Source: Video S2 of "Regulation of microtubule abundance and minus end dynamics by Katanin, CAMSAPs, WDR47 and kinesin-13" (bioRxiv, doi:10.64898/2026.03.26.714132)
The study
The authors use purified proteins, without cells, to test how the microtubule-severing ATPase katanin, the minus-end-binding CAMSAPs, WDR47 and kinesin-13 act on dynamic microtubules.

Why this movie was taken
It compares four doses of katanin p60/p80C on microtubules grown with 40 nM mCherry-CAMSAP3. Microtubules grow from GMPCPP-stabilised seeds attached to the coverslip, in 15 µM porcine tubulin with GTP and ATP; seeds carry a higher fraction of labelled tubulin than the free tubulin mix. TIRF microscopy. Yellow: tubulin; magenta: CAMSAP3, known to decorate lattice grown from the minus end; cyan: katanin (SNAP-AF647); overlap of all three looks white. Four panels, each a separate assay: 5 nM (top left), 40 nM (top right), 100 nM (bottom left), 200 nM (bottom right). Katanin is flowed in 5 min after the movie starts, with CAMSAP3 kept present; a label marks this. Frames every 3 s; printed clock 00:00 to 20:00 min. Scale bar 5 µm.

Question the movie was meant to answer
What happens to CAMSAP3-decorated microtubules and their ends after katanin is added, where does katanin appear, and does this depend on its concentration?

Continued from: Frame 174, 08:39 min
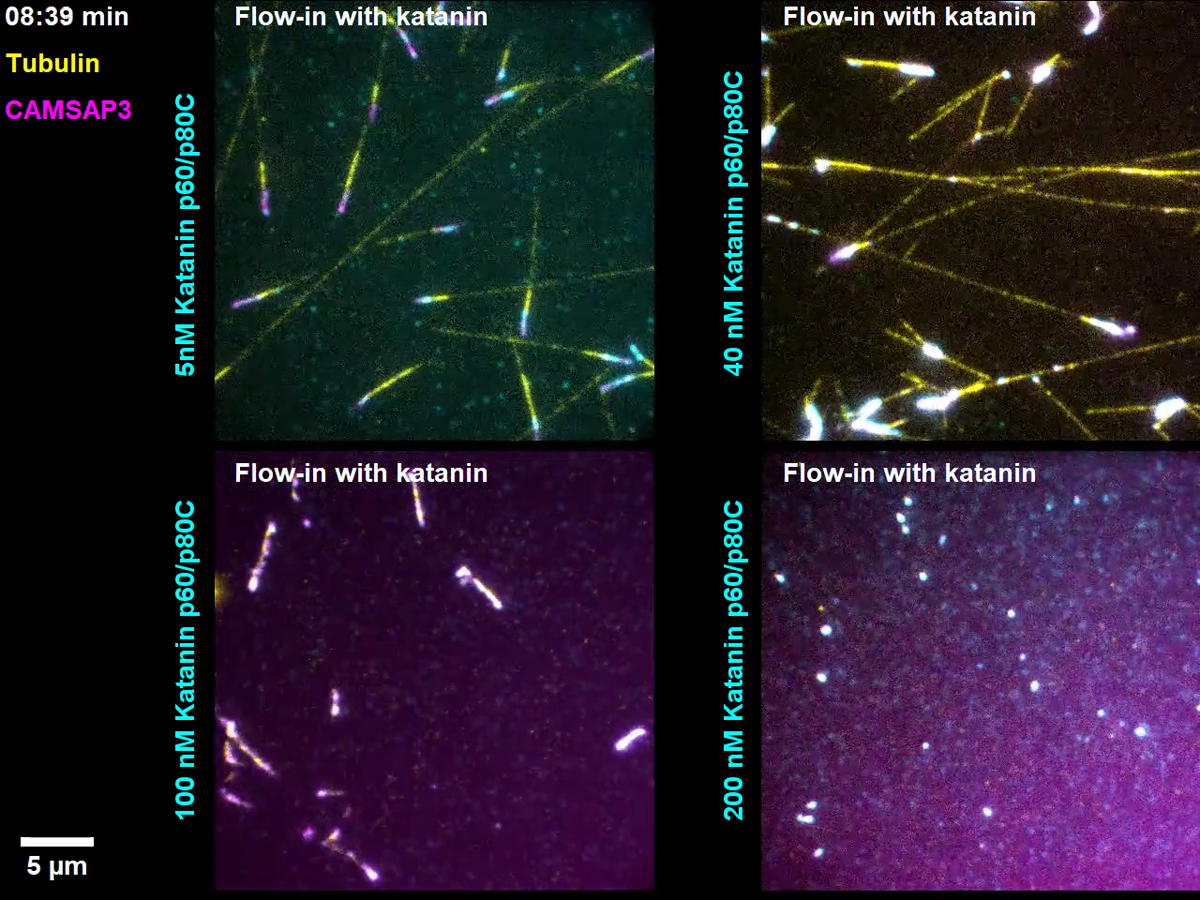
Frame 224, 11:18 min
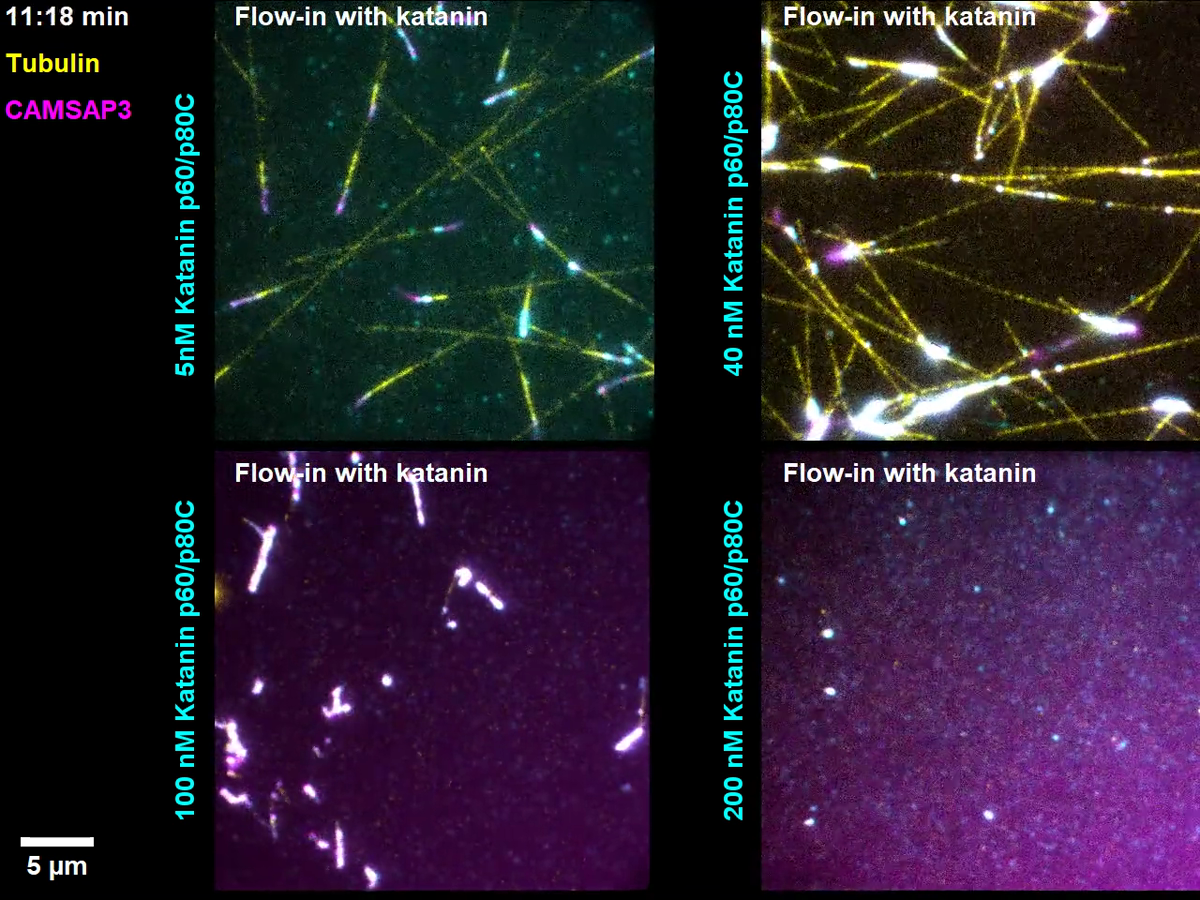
Katanin and CAMSAP3 at 40 nM now multiply the microtubules: dim lattices fan out from the co-coated clusters in growing numbers, many reaching several micrometres by 10:18, while clusters on one bundle extend and merge. Visible polymer nearly doubles in this interval. Net gain this fast suggests that tubulin extraction makes new ends, CAMSAP3 keeps minus ends from being lost, and free tubulin extends the plus ends. Nucleation or capture of drifting filaments could add to the count. One co-coated side branch swings away from its cluster by 11:18, so some links are flexible or loosely held.

The 5 nM assay also gains filaments, but partly by capture: one about 16 µm long, with two katanin–CAMSAP3 spots, appears almost whole between 09:48 and 09:51, far too fast for growth, so it probably landed from solution. One coated stretch kinks sharply from about 08:48, swings, and lines up with its seed again by about 11:00, as expected of a wall weakened at one point. Another gains tubulin, CAMSAP3 and katanin from about 09:45, a mild version of the thickening at 40 nM.

At 100 nM, short co-coated fragments accumulate and brighten. A few put out dim lattice, but none sustains long growth, so cutting probably outpaces elongation. At 200 nM the dots dwindle without regrowth, as remnants are dismantled or detach. Dose thus tips the balance from amplification to loss.

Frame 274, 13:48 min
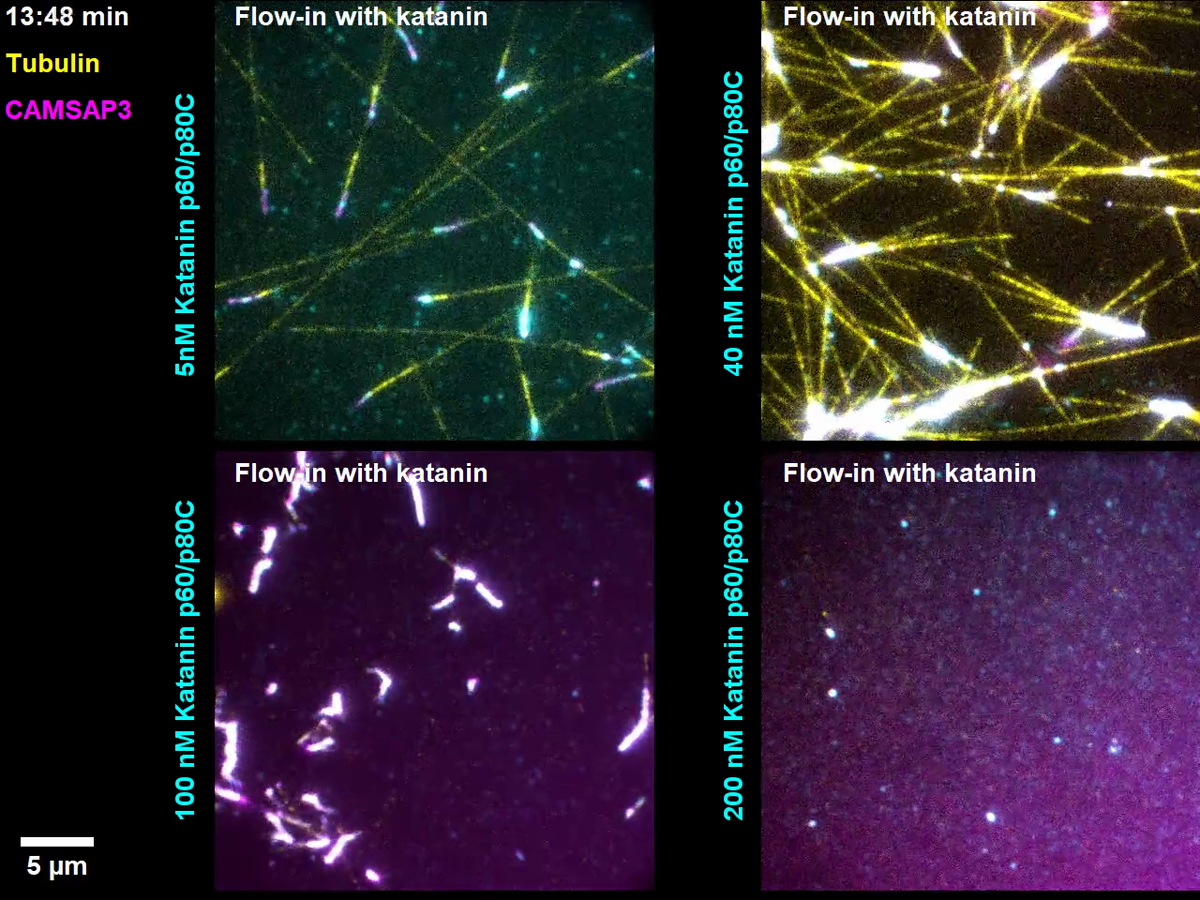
Katanin and CAMSAP3 at 40 nM keep multiplying microtubules, and the co-coated clusters now act as centres from which dense fans of dim lattice grow. Individual long lattices still disappear, so plus ends keep cycling, but new growth outweighs those losses. Ends of two clusters that carried mainly CAMSAP3 at 11:18 show all three signals by 12:09, perhaps because katanin follows CAMSAP3 onto new lattice, although wobbling between channel exposures could contribute.

At 100 nM, my earlier "cutting outpaces elongation" was too simple: short co-coated pieces multiply and lengthen, and one near the field edge extends to several micrometres. A gap across another long piece, already present by 13:06, opens by 13:48 as one half kinks away. Cutting and regrowth thus coexist, probably favouring short, coated polymer over long bare plus-end lattice.

At 5 nM, a coated stretch about 2 µm long collapses onto its seed within one 3 s frame at 12:39. Its total CAMSAP3 does not fall, so it has probably folded at a weakened point and stayed attached, rather than being cut free. On another seed the CAMSAP3-rich tip fades from view within 24 s of 11:18, yet nearly all the coated signal stays, so that tip probably also folded in or swung out of the TIRF layer. The sparse 200 nM dots still show no regrowth.

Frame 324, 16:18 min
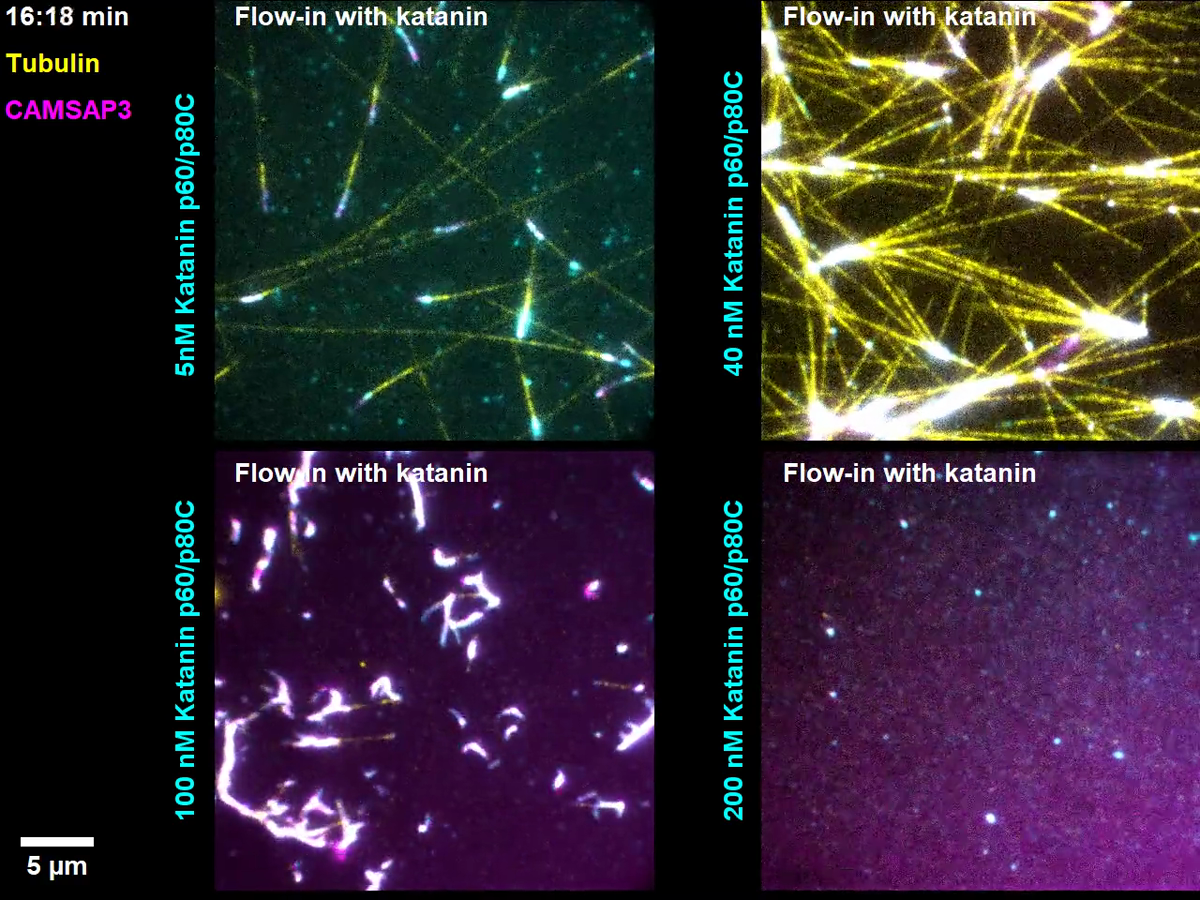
Katanin and CAMSAP3 now build up the polymer at 100 nM as well as at 40 nM, but in a different form. At 100 nM, co-coated pieces spread into areas that were nearly empty and lengthen or join into a curved chain and a ring-like cluster. By 16:18 a few extend dim, bare lattice for about 3–4 µm, so plus ends can outrun katanin for a while. That weakens my earlier view that no long growth is sustained there. The curved, kinked pieces probably have weakened or joined walls, and fragments arriving from solution could add to the count.

At 40 nM, the fans lengthen and meet between clusters. The clusters themselves change less, so most visible gain is now in bare plus-end lattice.

At 5 nM, one CAMSAP3-dominated stretch shortens abruptly at 13:54, within a frame or two, and turns bright in katanin while its seed persists. Its total CAMSAP3 barely changes, so the outer part has probably folded back onto the rest, as another stretch did at 12:39, rather than being trimmed away. A long plus end meanwhile grows by about 5 µm. At 200 nM, sparse dots come and go without any regrowth, so the loss remains stable.

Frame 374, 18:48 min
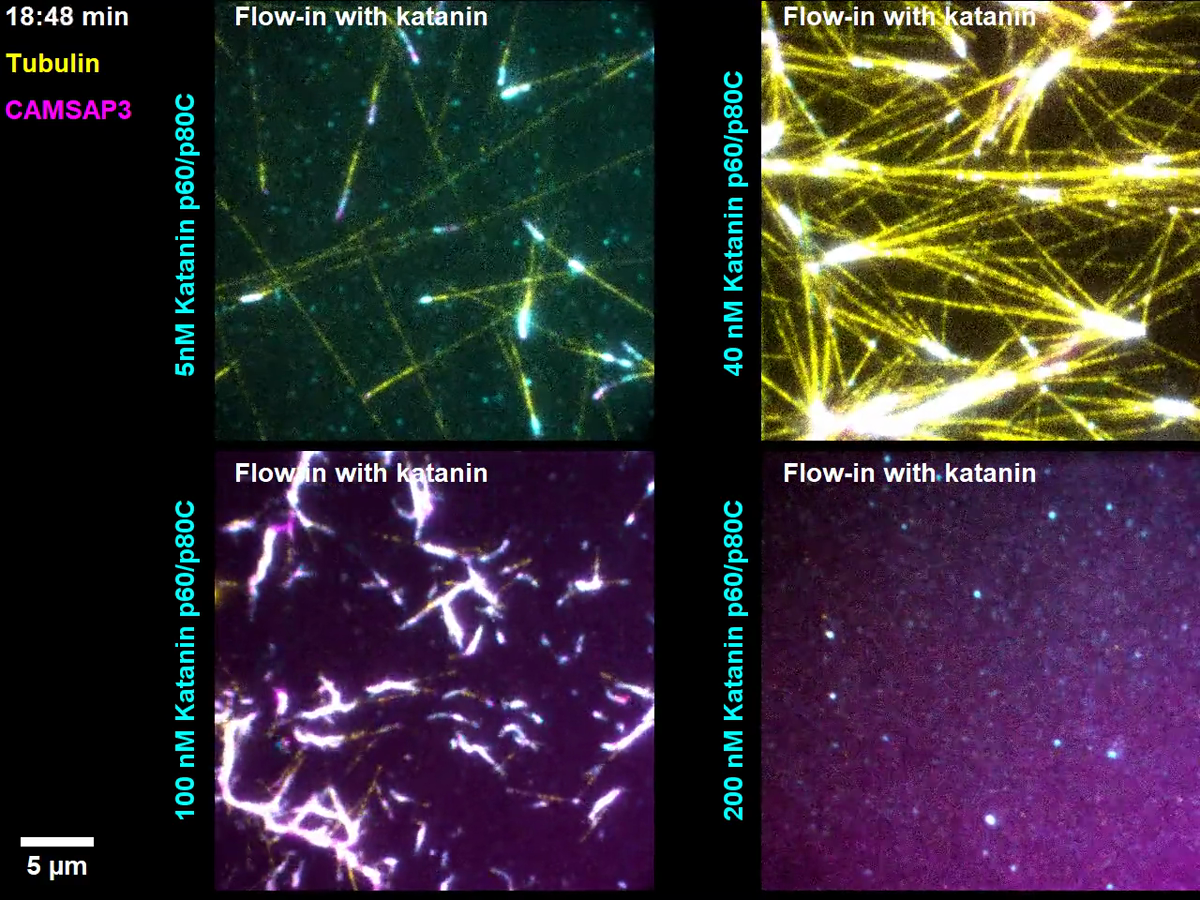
Katanin and CAMSAP3 are now making the most visible new polymer at 100 nM. Co-coated pieces multiply, lengthen and branch into sparsely occupied areas, and the ring-like cluster opens into a spiky, star-like one. Several pieces carry short, dim plus-end lattice. Continued cutting with regrowth of CAMSAP3-held fragments would explain this, but new pieces may also land from solution, and few individual cuts can be followed.

At 40 nM, the bare-lattice fans become somewhat denser while the main clusters hold their places. A CAMSAP3-dominated patch beside the largest cluster loses its distinct signal as tubulin and katanin become more prominent there, perhaps because katanin joins it or new lattice overlaps it.

At 5 nM, one long lattice disappears while others cross the field. Two seeds also lose most of their CAMSAP3-rich ends, at 16:51 and 16:54, each within a frame or two and with no later return. Their CAMSAP3 signal falls by half or more while the seeds stay, unlike the earlier folding, so these ends were probably cut off near the seed rather than slowly trimmed. At 200 nM, no filaments regrow; a bright tubulin mass at 18:24 is gone by 18:48, so it was probably a passing aggregate.

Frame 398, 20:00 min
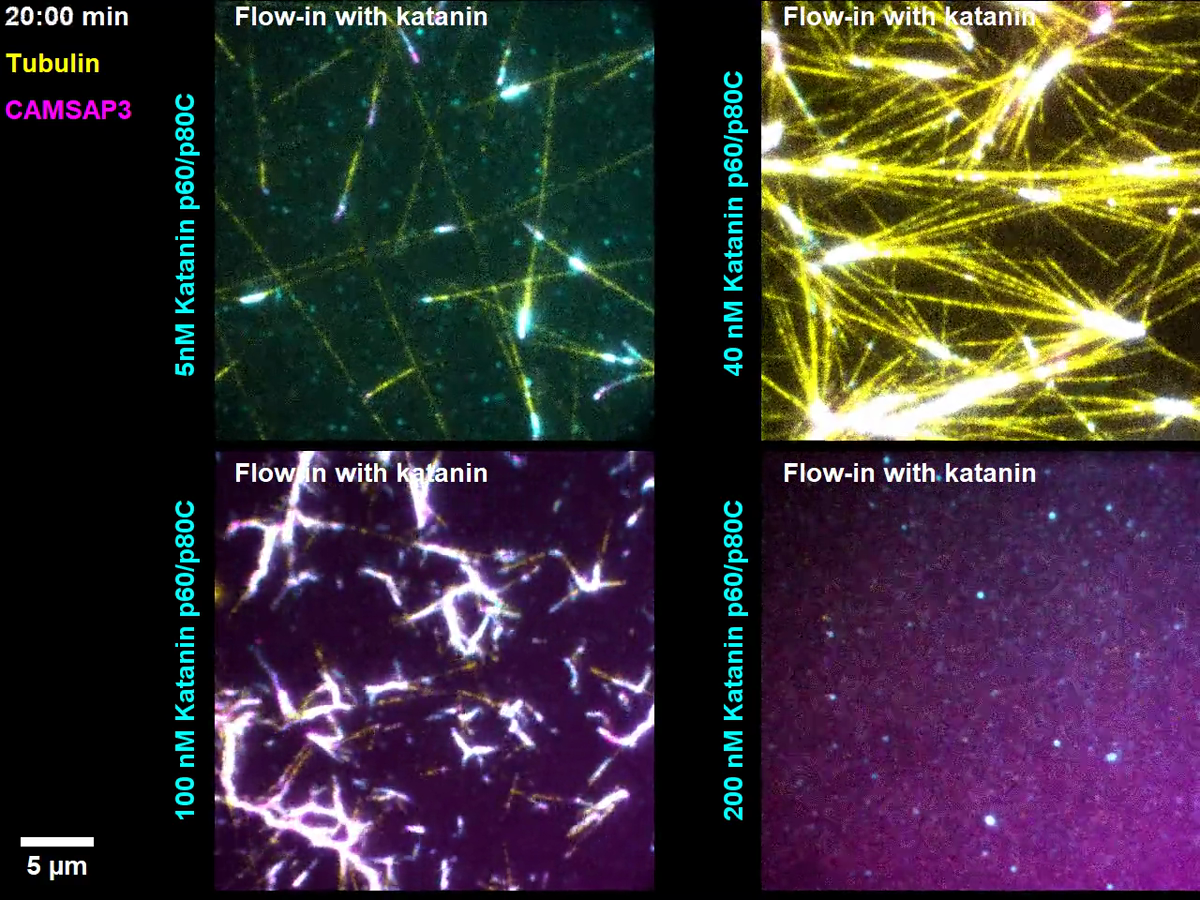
Katanin and CAMSAP3 end the movie with their dose-dependent outcomes still in place. At 100 nM, co-coated pieces keep lengthening and branching: one large piece gains side arms, and the star-like cluster closes back into a loop. Some bare plus-end lattices now reach several micrometres, so regrowth still coexists with cutting, although joining or landing of fragments may add to the network.

At 40 nM, individual dim lattices come and go while the clusters barely change. Their fans therefore look close to a dynamic balance, though the dense overlap prevents counting.

At 5 nM, one long crossing lattice is largely lost, and about 10 µm of another appears beyond an anchored, co-coated stretch within about 12 s, too fast for plus-end growth, so a second filament probably settled there. A small CAMSAP3-rich stretch turns compact at about 19:12 as its tubulin and CAMSAP3 signals rise and its katanin hardly changes. It has probably settled or folded closer to the glass, again showing that bound katanin need not mean immediate destruction.

At 200 nM, nothing regrows, probably because few fragments survive long enough to act as templates. Intermediate doses thus multiply polymer, whereas excess katanin eliminates it.

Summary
Microtubules grow from GMPCPP seeds, with dynamic plus ends and slow minus ends whose new lattice holds CAMSAP3. From 00:00 to 05:00, bare plus-end lattices cycled while CAMSAP3 stretches barely lengthened. Katanin then joined the CAMSAP3 stretches, seen first at 200 nM (05:09), where it spread over whole filaments. Long lattices broke internally by about 05:42, and little more than dots remained by 08:39, without regrowth.

At 40 nM, coated stretches kinked and partly broke off (06:09 to 06:33) and polymer first fell by about a fifth to a quarter. Co-coated stumps then thickened and sprouted lattices from about 07:15, forming dense fans by 13:48. At 100 nM, filaments first broke into short co-coated fragments (about 07:24 to 08:39), which then multiplied, lengthened and branched until 20:00. At 5 nM, binding was weaker and minus-end growth seemed slower. Coated stretches kinked or folded back in single steps (12:39, 13:54), and two ends were lost abruptly (16:51, 16:54). Some extra filaments arrived whole, apparently from solution.

Katanin probably creates new ends, CAMSAP3 preserves minus ends and tubulin extends plus ends. Polymer is gained when fragments survive to regrow and lost when cutting outruns regrowth.

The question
The movie answers this partly. It clearly shows katanin accumulating preferentially on CAMSAP3 stretches (200 nM at 05:09; 5 and 40 nM by 05:42), with spread onto bare lattice and seeds at 200 nM. Outcome differs strongly by dose: occasional kinking and loss of coated ends at 5 nM, brief loss then long-lattice amplification at 40 nM, fragmentation then short-polymer build-up at 100 nM (08:39, 13:48, 20:00), and near-complete loss at 200 nM (08:39 onward). Mechanism is less clear: few cuts were followed individually, and nucleation or landing of filaments could add polymer. Each dose is one field, with different starting caps and katanin arrival times, and there is no inactive-katanin control. The same paper's Video S1, without CAMSAP3, is a useful comparison: 40 nM katanin does little there, 200 nM multiplies polymer and 400 nM destroys it. CAMSAP3 therefore appears to make katanin several times more potent.

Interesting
1. Polymer form changes between 40 and 100 nM: long bare plus-end fans versus short, curved, mostly co-coated pieces. Similar short, curved, katanin-coated pieces form at 200 nM without CAMSAP3 in Video S1, so katanin coating or cut spacing, rather than CAMSAP3 itself, may limit bare lattice. I am confident of the difference, not the cause. Varying CAMSAP3 at fixed katanin, and using ATPase-dead katanin, would separate these.

2. Filaments radiate from persistent co-coated clusters. The clusters may hold severed fragments together, or may concentrate tubulin and nucleate, as CAMSAP2–tubulin condensates do at higher CAMSAP concentrations (PMC9239687). One spot-capped piece at 40 nM grew at about 2 µm/min, which favours regrowth of fragments, but the origin of most filaments is uncertain. Seed-free assays, a tubulin colour switch at katanin addition, and plus-end markers would show where new filaments start.

3. At 5 nM, katanin's damage to CAMSAP3 stretches appears as sudden kinks, folds and losses rather than gradual shortening, and one kinked stretch realigned with its seed. Katanin may weaken one site until the wall hinges, and some sites may be repaired by free tubulin before they part. Confidence is good for the stepwise behaviour, since it appears within one or two frames, but low for repair. Imaging differently labelled tubulin at the kinks, with and without free tubulin, would test this.

